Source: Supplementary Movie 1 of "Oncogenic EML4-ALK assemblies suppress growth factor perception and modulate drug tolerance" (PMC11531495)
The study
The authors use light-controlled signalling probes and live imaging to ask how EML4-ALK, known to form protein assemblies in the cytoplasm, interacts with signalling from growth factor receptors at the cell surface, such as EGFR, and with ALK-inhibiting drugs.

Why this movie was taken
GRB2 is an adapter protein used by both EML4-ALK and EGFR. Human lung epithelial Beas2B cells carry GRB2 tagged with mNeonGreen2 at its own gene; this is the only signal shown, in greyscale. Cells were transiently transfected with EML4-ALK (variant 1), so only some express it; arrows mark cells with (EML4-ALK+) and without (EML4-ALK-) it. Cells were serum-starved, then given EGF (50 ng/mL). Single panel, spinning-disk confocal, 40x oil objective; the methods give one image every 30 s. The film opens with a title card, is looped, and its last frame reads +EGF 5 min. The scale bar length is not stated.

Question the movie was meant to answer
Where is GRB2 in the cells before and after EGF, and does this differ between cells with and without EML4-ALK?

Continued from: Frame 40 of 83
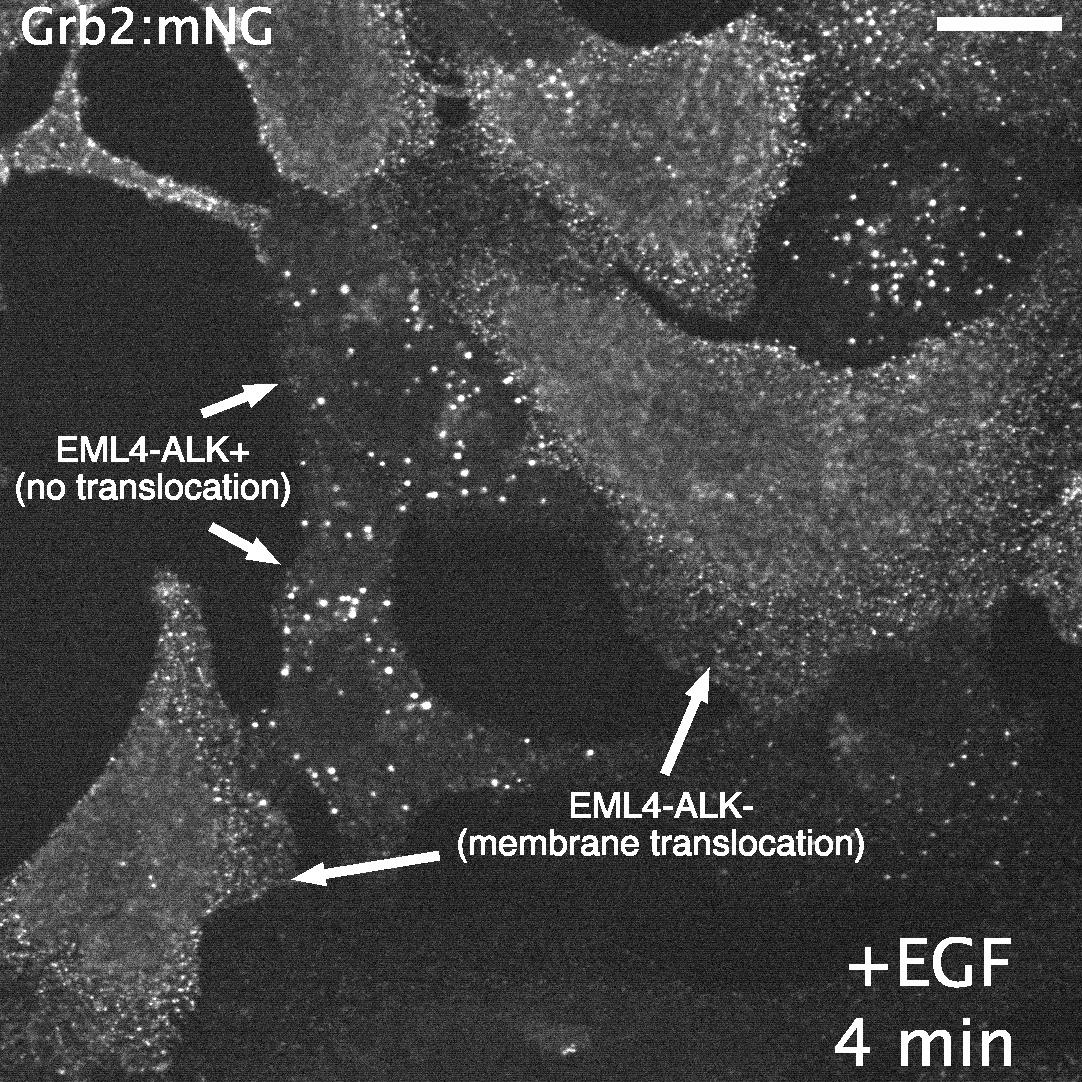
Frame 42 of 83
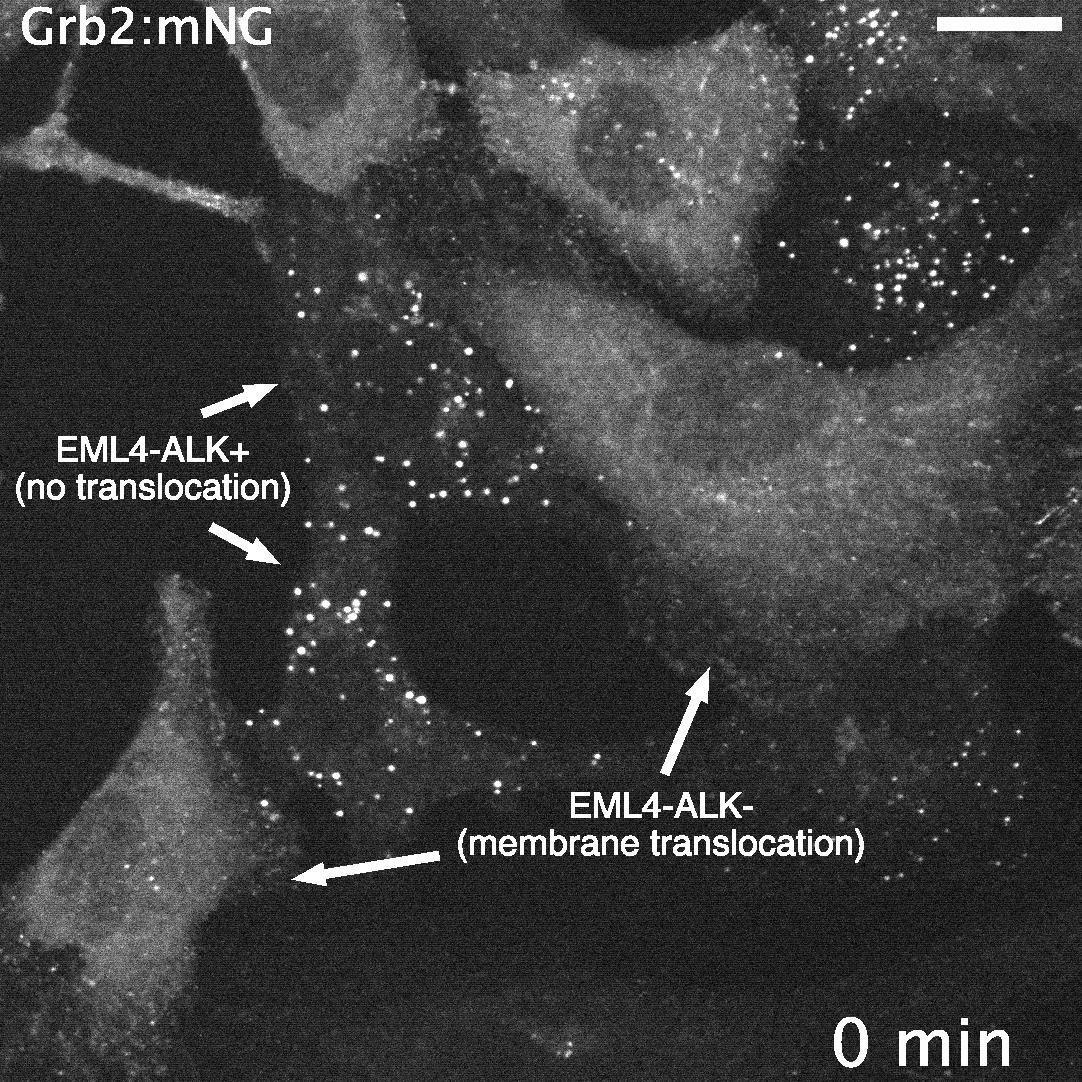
GRB2 stays docked from 4 to 5 min in the cells without EML4-ALK, with fine spots still lining their margins; the smooth cytoplasm that follows is only the loop back to 0 min, so no release has occurred.

The pre-EGF pool is not perfectly uniform. The large marked cell and its diffuse neighbours hold some GRB2 in short streaks toward their thin edges. By 5 min round spots dominate there, although the brightest streak beside the large cell is still present. The streaks may be focal adhesions, since GRB2 can associate with phosphorylated FAK in other cells [PMC7324865], or just membrane folds. If they are adhesions, starvation leaves some phosphotyrosine sites, and EGF adds many more.

The upper diffuse neighbour's nucleus, distinct at 0 min, is only partly distinct at 5 min, and its diffuse GRB2 is about 30% lower in both nucleus and cytosol. The free pool is therefore probably smaller in this cell too, beyond any remaining difference in focus.

The adjoining puncta-rich cell keeps its main puncta, but they are dimmer at 5 min than at 0 min, through focus, bleaching or modest GRB2 loss.

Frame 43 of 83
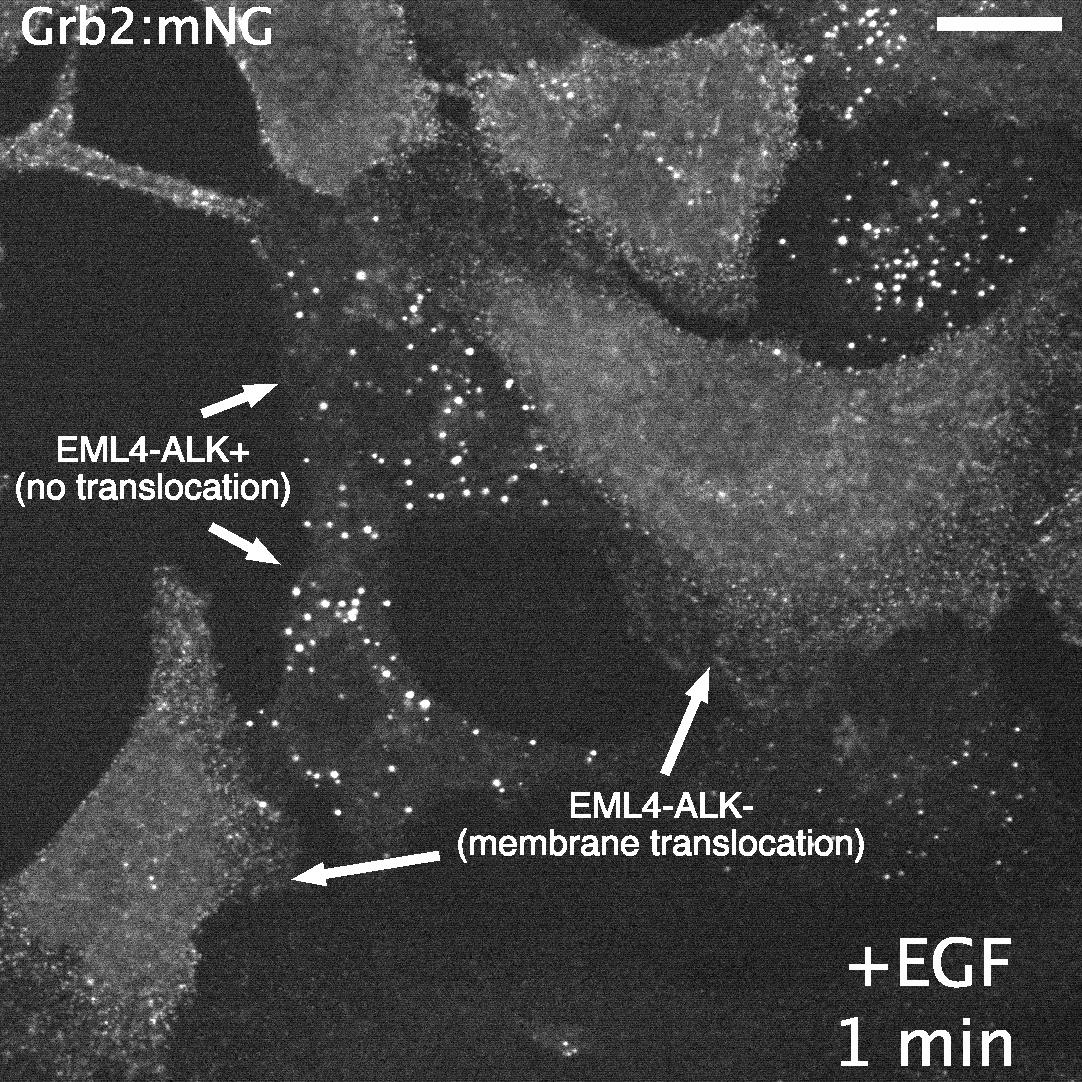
This is the first minute replayed again, so GRB2 is showing the same docking response, not a second one. In the large EML4-ALK- cell, the new GRB2 spots crowd over the thin skirt and are sparse over the body, where out-of-membrane cytosol probably hides them.

The short GRB2 streaks at the edge of the neighbour beside that skirt persist at 1 min while round spots appear around them. They are therefore probably separate structures, perhaps adhesions, that EGF has not yet dissolved or converted into receptor sites.

The smaller marked cell's process and base look broader as its nucleus disappears, which fits an optical section nearer the substrate, though rapid spreading is possible. Such a shift would exaggerate the apparent speed of docking, but the spots last to 5 min, when the large cell's nucleus is visible again. In the EML4-ALK+ cells, GRB2 keeps its puncta, with no comparable peripheral speckling.

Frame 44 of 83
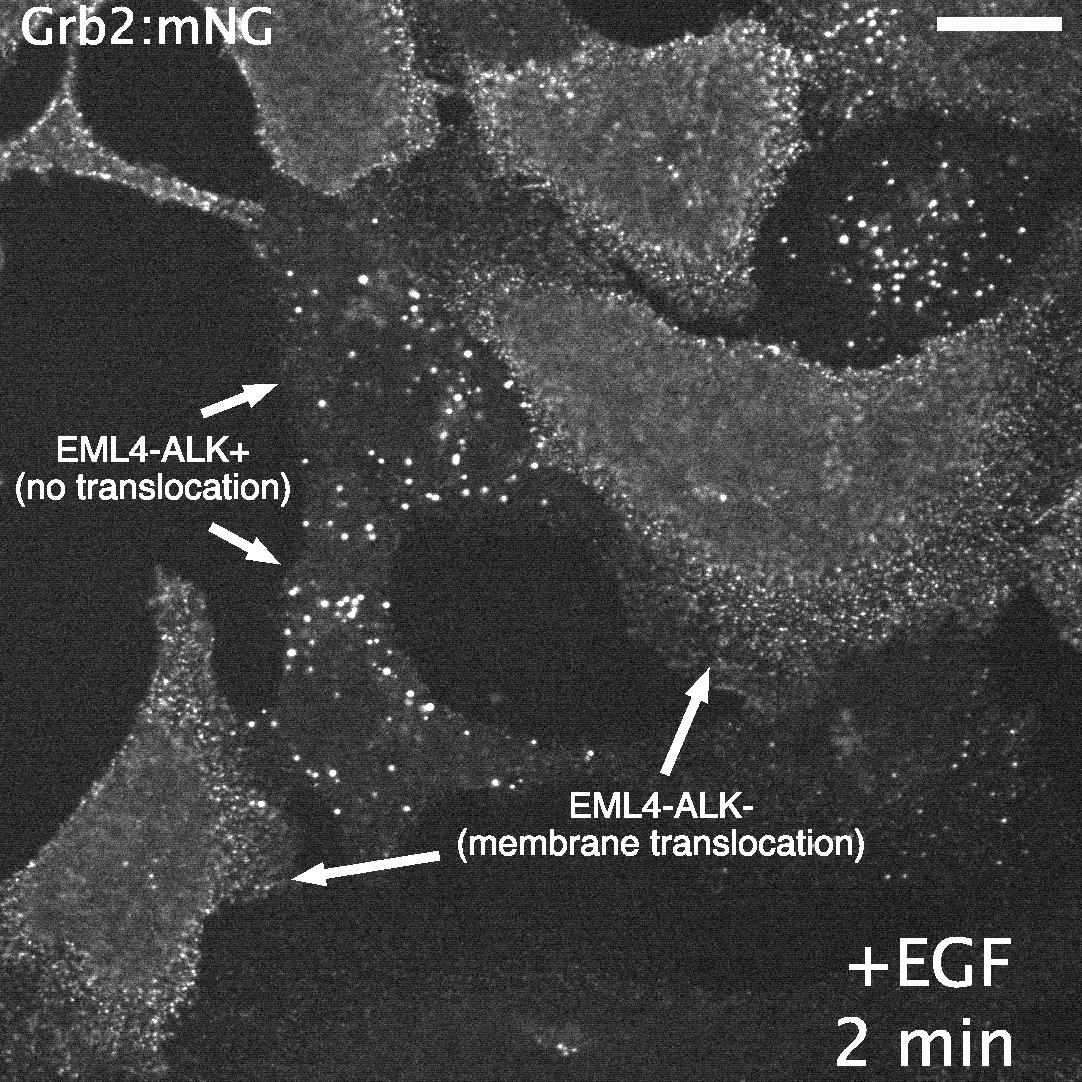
This is the replayed step from 1 to 2 min, so it is the same strengthening of GRB2 docking in the cells without EML4-ALK, but the shape of the docking zone now tells us something about where it happens. In the large marked cell, GRB2 spots form a narrow row along the border facing the puncta-rich cell, yet spread into a broad belt over the opposite, thin skirt. The likeliest reason is geometry: a steep side wall crosses the optical section as a line, while flattened membrane lies within it as a sheet. This supports the plasma membrane as the main docking site, with EGFR probably active on both sides, rather than a signal confined to one edge.

The puncta-rich cell facing that row keeps its GRB2 assemblies in nearly the same arrangement on a dark cytosol, without a matching row of its own. The marked EML4-ALK+ cells likewise keep their puncta, with only small shifts, and still show no comparable band.

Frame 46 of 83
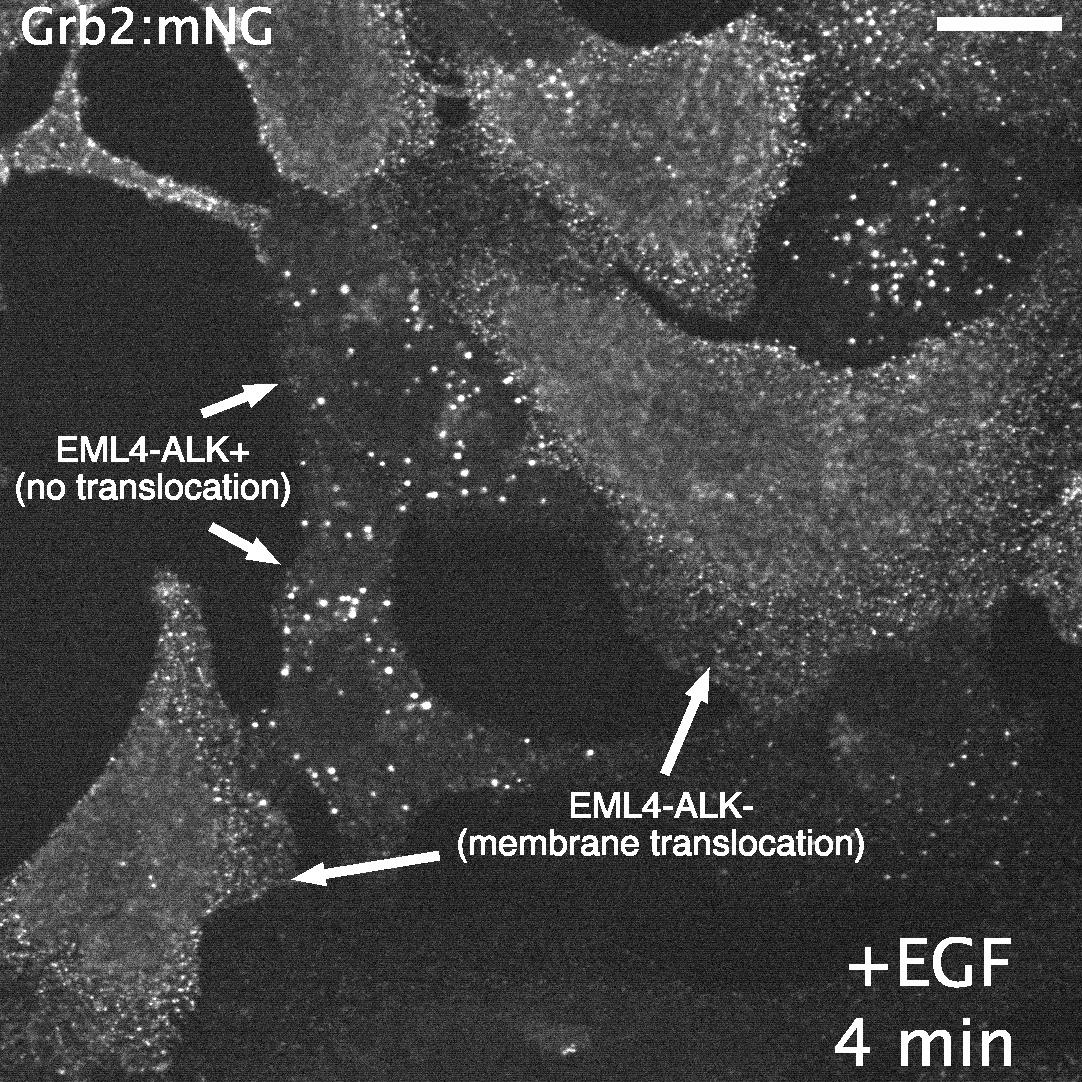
This replayed 2 to 4 min stretch adds no new response, but it tests the geometry I proposed for GRB2 docking in the large EML4-ALK- cell. Both docking zones last: the broad belt over its thin skirt keeps nearly all its spots to 4 min, losing only about a tenth of its contrast as cytosolic haze covers its inner part, and the row along its steep border with the puncta-rich cell holds or gains slightly. A slightly raised optical section would do this, because it begins to leave a flat membrane sheet but still crosses a side wall. The faint return of a darker nuclear area in the same cell points the same way. Docking has therefore not collapsed on the skirt, though some receptor internalisation could add to the small loss.

The puncta-rich cell keeps most of its GRB2 assemblies sharp and in place throughout, so any shift must be small, or partly a thickening of the large cell itself. The marked EML4-ALK+ cells still show no comparable edge band.

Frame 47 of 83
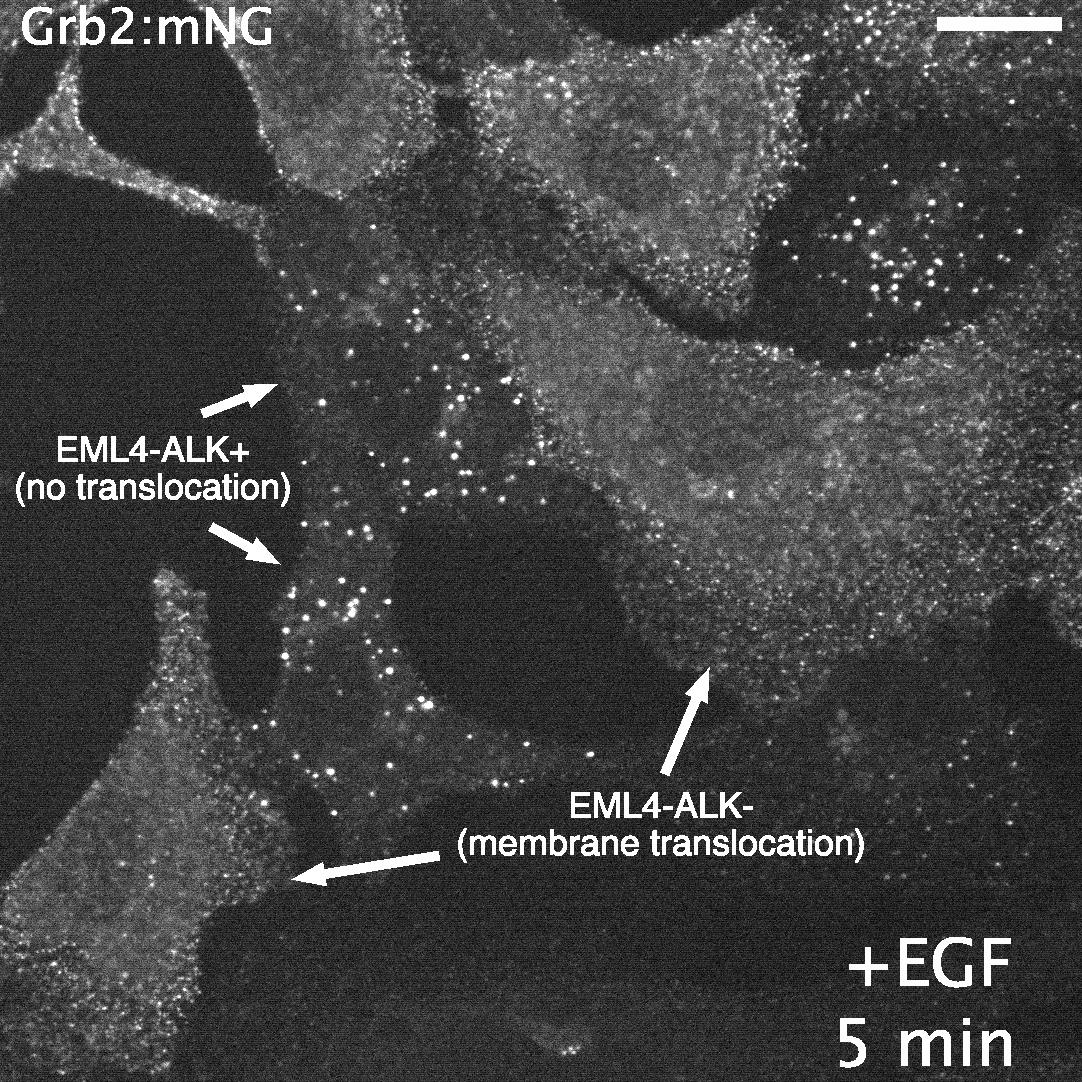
This replayed 4 to 5 min step adds no new response, but it shows that GRB2 docking outlasts the shift in focus. In the large EML4-ALK- cell, the nucleus becomes distinct while GRB2 spots still mark the border facing the puncta-rich cell, as expected if the optical section has risen but still crosses a docked side wall. The cytoplasm beside the nucleus looks more mottled, and a blurred patch sharpens into a partial ring next to a bright spot. These could be vesicles carrying GRB2, but nothing shows that they came from the surface.

Fine spots lose about a fifth of their contrast on the smaller marked cell's process and base alike, and less on the large cell's skirt. The upper EML4-ALK+ cell's puncta dim by a similar amount. Because unrelated structures fade together, refocusing or bleaching is likelier than GRB2 release from EGFR, and this is weak evidence for either kind of unbinding. Meanwhile the puncta-rich cell and the marked EML4-ALK+ cells keep nearly every assembly in place, still without a comparable edge band.

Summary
GRB2 is a shared adapter that docks on phosphotyrosines, so its location reports which active kinase has provided binding sites. At 0 min, after starvation, cells without EML4-ALK hold GRB2 mostly diffuse in the cytoplasm. In EML4-ALK+ cells it is concentrated in dozens of cytoplasmic puncta, and the diffuse signal between them is only about a fifth as strong. Active ALK probably supplies the sites: in the same cell line, clusters of kinase-dead fusion recruit no GRB2 [PMC8127962], and in this paper's Movie S2 an ALK inhibitor dissolves most GRB2 puncta within tens of minutes as diffuse GRB2 rises.

By 1 min of EGF, GRB2 in the cells without the fusion forms many faint spots along margins and thin skirts. These brighten by 2 min, plateau to 4 min and are still present, a little dimmer, at 5 min, consistent with sustained docking on phosphorylated EGFR in clusters, coated pits or early endosomes. Diffuse GRB2 in these cells falls by about 20 to 35% by 5 min, but not in the EML4-ALK+ cells, so docking probably draws on the free pool. In the marked EML4-ALK+ cells, nearly all puncta persist, about a quarter dimmer by 5 min, and no comparable edge band forms. The film repeats this one response; each return to 0 min is a replay, not recovery.

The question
The movie answers the localisation question clearly for these few cells. Before EGF (frames 17, 36, 42), GRB2 is mainly diffuse without EML4-ALK and mainly in cytoplasmic puncta with it. After EGF (frames 25 and 26 for onset, 28 and 47 for persistence), GRB2 gathers strongly at the periphery only in the marked EML4-ALK- cells. A few weak specks on a small lobe of one EML4-ALK+ cell are the only hint of docking there.

It answers the mechanism only partly. Sequestration of GRB2 fits well, but EGFR phosphorylation, total GRB2 and EML4-ALK itself are not shown. Weaker receptor activation, or docking too dim to detect, remains possible. A focus change between time points blurs the exact size of the free-pool loss and of the dimming. The single plane, few cells and five minutes leave later or smaller responses open.

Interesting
An unmarked area at the upper corner has large puncta and some diffuse GRB2 at 0 min. Its fine spots are almost absent at 1 min, begin at 2 min and are numerous from 3 min, later than in its diffuse neighbours. One cell with spare free GRB2 might make both structures, implying a graded limit set by the ratio of fusion to GRB2. Confidence is low, because cells may overlap. Test: label the fusion and membrane, image in 3D, and titrate both proteins.

The two GRB2 structures differ in stability. Most assemblies keep nearly the same arrangement for 5 min, while the fine EGF-induced spots largely rearrange from one minute to the next. Earlier bleaching experiments in this cell line found low, variable exchange of GRB2 at the assemblies [PMC8127962], so they could act as a slow trap. Confidence is high for the persistence, moderate for the turnover and low for the trap. Test: track both structures at one-second intervals, and bleach GRB2 at assemblies before and after EGF.

Short GRB2 streaks near the edges of diffuse cells exist before EGF, and the brightest is still present at 5 min among the new round spots. They may be adhesions that bind GRB2 independently of EGFR. Confidence is low to moderate, since membrane folds could look alike. Test: co-image paxillin, inhibit FAK, and use TIRF.

